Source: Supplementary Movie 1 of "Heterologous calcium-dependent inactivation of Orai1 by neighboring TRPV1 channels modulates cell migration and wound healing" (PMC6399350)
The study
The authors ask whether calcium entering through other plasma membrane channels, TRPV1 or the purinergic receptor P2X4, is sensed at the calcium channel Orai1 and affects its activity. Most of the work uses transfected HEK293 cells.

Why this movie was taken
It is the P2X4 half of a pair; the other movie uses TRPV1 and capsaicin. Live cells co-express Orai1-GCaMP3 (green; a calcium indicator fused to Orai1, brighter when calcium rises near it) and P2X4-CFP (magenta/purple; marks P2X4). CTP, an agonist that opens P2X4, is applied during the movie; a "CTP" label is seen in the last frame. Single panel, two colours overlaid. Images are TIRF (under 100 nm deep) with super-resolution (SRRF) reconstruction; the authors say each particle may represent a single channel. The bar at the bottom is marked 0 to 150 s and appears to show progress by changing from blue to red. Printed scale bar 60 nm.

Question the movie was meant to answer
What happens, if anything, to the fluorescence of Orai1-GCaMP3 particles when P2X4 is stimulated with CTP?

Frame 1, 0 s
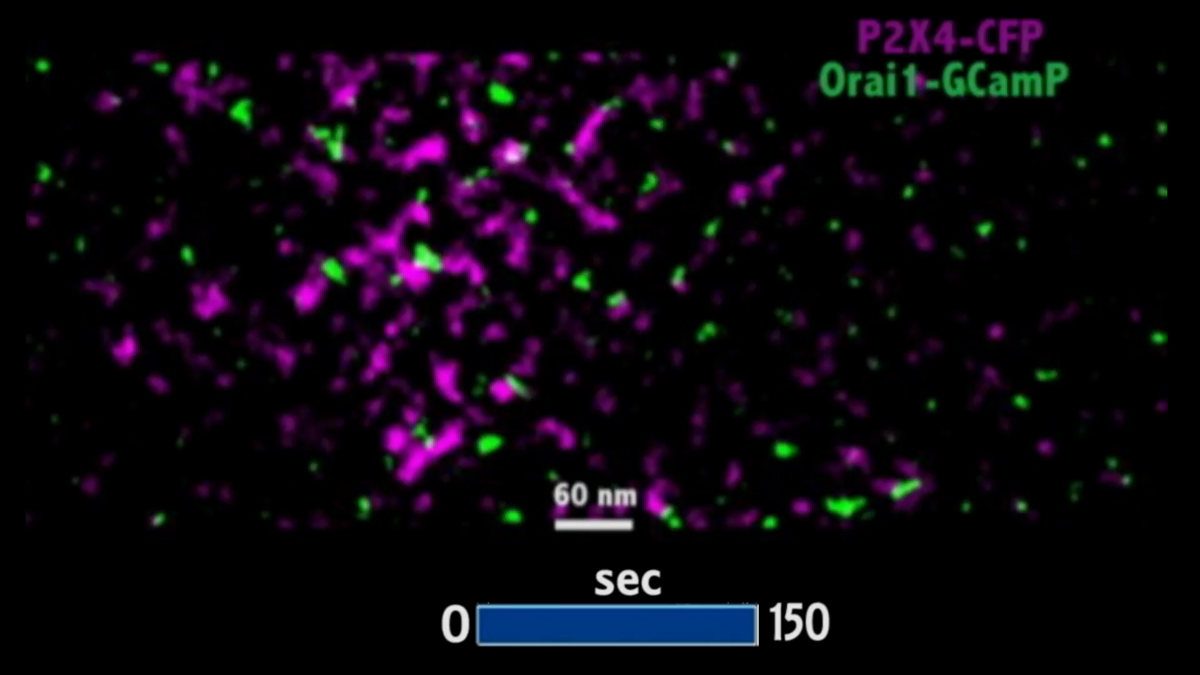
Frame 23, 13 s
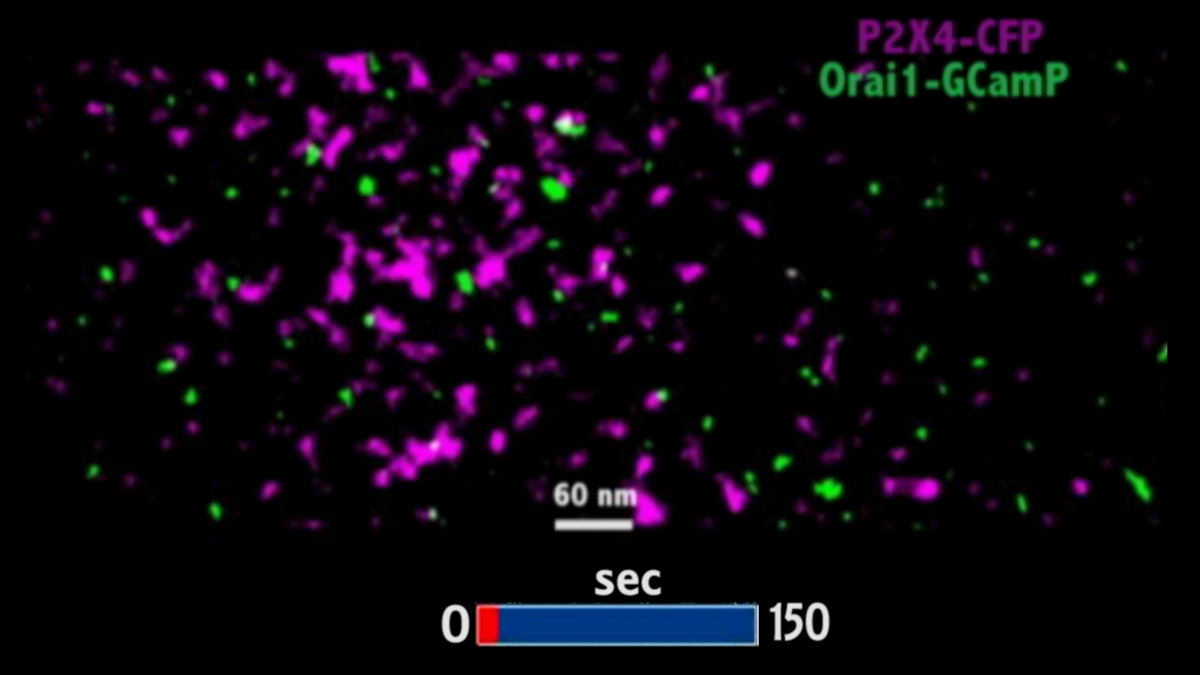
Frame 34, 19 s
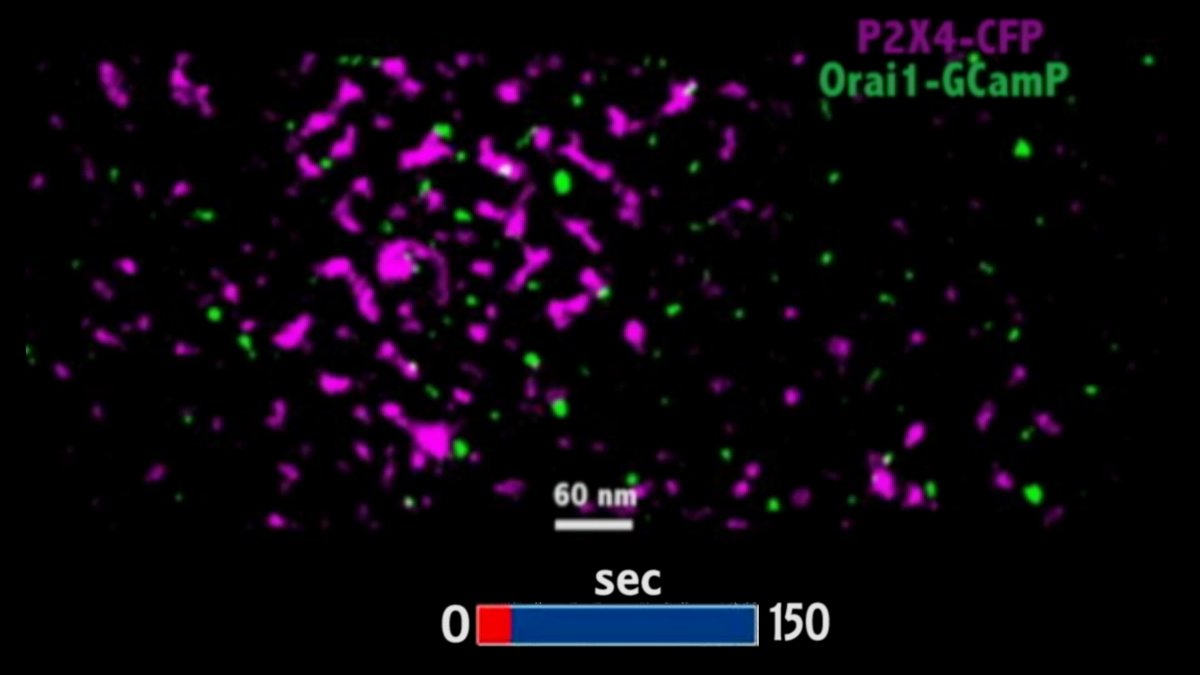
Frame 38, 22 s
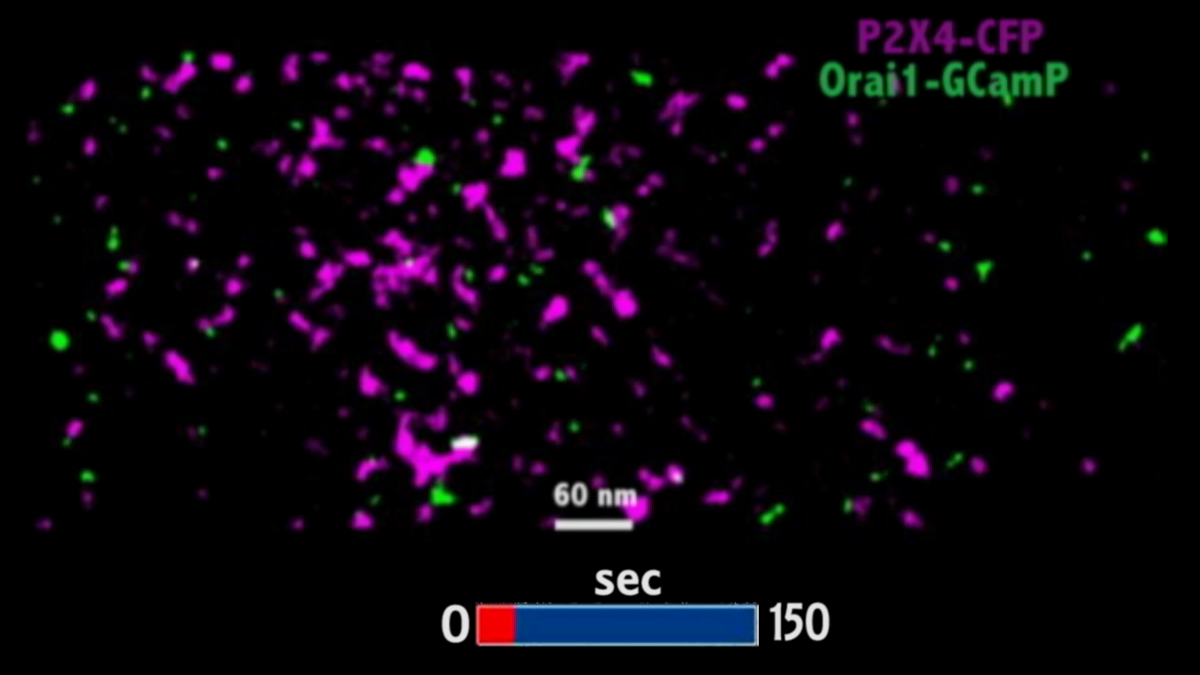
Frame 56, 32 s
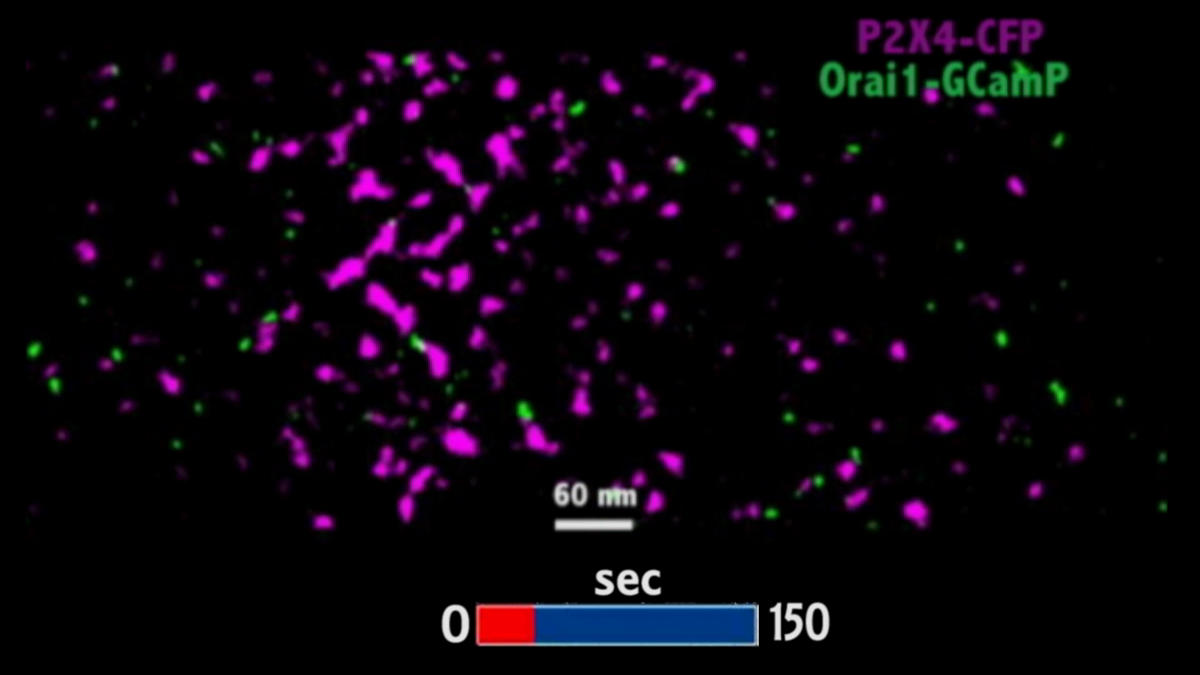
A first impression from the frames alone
P2X4's regional pattern outlasts what free diffusion allows at the printed scale, so either confinement is extreme or the scale is wrong. Seen: the field is roughly 15 bar lengths wide and 6 high, so about 0.9 by 0.36 µm at face value, and typical particles are well under one bar. P2X4 stays concentrated in one side of the field, with fixed sites a few bars across, for most of 150 s. Established: the diffraction limit for these fluorophores is around 200 nm, so the whole field would be only a few resolution elements across, and SRRF in live cells usually resolves well above 10-20 nm. Even slow membrane protein diffusion should level differences over a few hundred nm within seconds to tens of seconds. Inference: either P2X4 is held in a nanoscale compartment with exchange inside it, or the physical field is larger than labelled and the particles are groups of channels. This decides whether Orai1-P2X4 contact, single-channel identity and local calcium reach can be read from the movie at all.

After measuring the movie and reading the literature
Movie's 60 nm scale bar is too small
In both movies of this paper the 60 nm scale bar conflicts with the paper's own microscope settings and is probably four to eight times too small, so the spots cannot be read as tightly spaced single channels, although the P2X4 pattern in the one P2X4 movie does stay in place for two minutes.

P2X4 does keep its place in this one movie. It has about 72 distinct images, one every ~2.1 s. Individual spots are gone by the next image, but the broad pattern correlates 0.94 after 2 s and 0.92 after two minutes, and structure 24-48 px wide holds at 0.33 to 0.28. Jittering each image by 40 px drops that finer correlation from 0.30 to 0.13, so fixed sites exist beyond a smooth gradient. Orai1 shows weak fine memory, but with a third as many spots.

The printed scale makes this look extraordinary. The 60 nm bar implies a field 0.90 x 0.38 um holding about 137 spots, each 7-11 nm wide. The Methods give 100 nm camera pixels, fivefold SRRF magnification and 40-60 nm accuracy, so each spot would be smaller than one 20 nm output pixel and the field under four camera pixels tall. If the movies were made as stated, bar and Methods cannot both be right, and the bar is very likely the error. The same bar is on 2 of 2 movies.

How wrong is inferred; no raw metadata or nanoruler was available. Resampling lines in both movies fit a source image of 360 x 150 pixels with the bar exactly 24 pixels. As SRRF pixels that is 72 x 30 camera pixels, matching the 32-row strip, and the bar is ~480 nm; if doubled for display, ~240 nm. Compression makes such lines too, so I give four- to eightfold.

The first reader's either/or is half resolved. The scale is wrong, but diffusion does not prove it, and rescaling does not remove everything. With the published Orai1 mobility of ~0.1 um2/s (none found for P2X4), levelling across the field goes from under 1 s to ~50 s. Cell footprint or uneven light could make the gradient, since the right never fills while the left dims. Sites 0.1-0.2 um wide should still fade within a second, so they need anchoring, vesicles or a fixed optical pattern. Against real P2X4 sites, Orai1's time-mean shares the map (0.56-0.77), and same-image channel correlation (0.30 against 0.03) suggests colour leakage.

In the parts I read, the paper does not note the conflict. Fig. 5a pairs measure ~69 nm by its bar while Fig. 5c plots ~310-355 nm (by eye); TRPV1 is off by less, so one error does not explain both. Single-channel identity and contact distances should not be read from this movie.

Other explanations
1. Bar correct, extreme nanoscale confinement. For: the label, repeated on movie 2 and Fig. 5a. Against: 20 nm SRRF pixels and 40-60 nm accuracy. ~0.04.
2. Bar correct, Methods wrong: needs 2.5-5 nm per output pixel. Against: 7-11 nm spots in live SRRF, while the SRRF paper gives better than 150 nm for live GFP. ~0.05.
3. Broad pattern is cell footprint or uneven illumination. For: right side never fills as left dims; smoothed P2X4 and Orai1 time-means match, r=0.98. Against a pure form: P2X4 contrast 4.9 v Orai1 1.65. Caution: same-image channel correlation 0.296 v 0.032 between images, so display, codec or spectral leakage may make the maps alike. ~0.6.
4. Real fixed P2X4 sites (anchored clusters, near-membrane vesicles). For: jitter null. Against: Orai1's time-mean shares the fine map (r=0.56 at 12 px, 0.77 at 24 px), which optics or leakage would give. ~0.3 for the fine sites.
5. SRRF macro-pixel or camera fixed pattern: macro-pixel artefacts are documented for SRRF. Weak Orai1 memory argues against a shared grid, but Orai1 has a third as many spots, so the comparison has less power; not excluded.

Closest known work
Nearest: PMC6399350 (opened), the source. It prints the parameters that expose the error. Left as new: only the mismatch between those parameters and the bar, and the measured P2X4 pattern persistence in one movie.
PMC4990649 (opened): original SRRF; better than 150 nm for live GFP, ~75 nm microtubules resolved in fixed data. Same method, not this movie.
PMC10703683 (opened): eSRRF; SRRF reconstruction artefacts, nonlinearity and macro-pixel artefacts. Same class of caveat.
PMC6658532 (opened): Orai1 tracking in HeLa, D ~0.11 um2/s at rest, stated similar to HEK293. Diffusion benchmark; no P2X4.
PMC8508626 (abstract only): P2X4 targeted to endolysosomes, a possible source of fixed sites; untested here.
No correction notice and no P2X4 diffusion coefficient appeared in my searches, which cover open literature only.

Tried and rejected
~19.8 px periodicity of Orai1 peaks as camera pixel: would give ~385 nm per bar; set aside because it sits next to 20 px video macroblocks and is not the main line in movie 2, though a weaker 18.2-18.4 px line there scales with the bar, so it is not fully excluded; it still makes the bar about sixfold too small. The 6.34 px line as SRRF pixel: not relied on; strongest in chroma and horizontal, so likely chroma subsampling. Calibrating from the paper's distances: rejected because the factors disagree (nearest peaks 25.9 v 22.1 px, ~20 v ~19 nm at the bar, against plotted ~350 v ~78 nm). My nearest-peak measure is not their tracking correlation, and leakage may shorten it, so I do not claim Fig. 5c is wrong. Movie 2 green persists even at <12 px (0.445), perhaps compression residue, not tested, so not used. First band run gave no output; redone in a check.

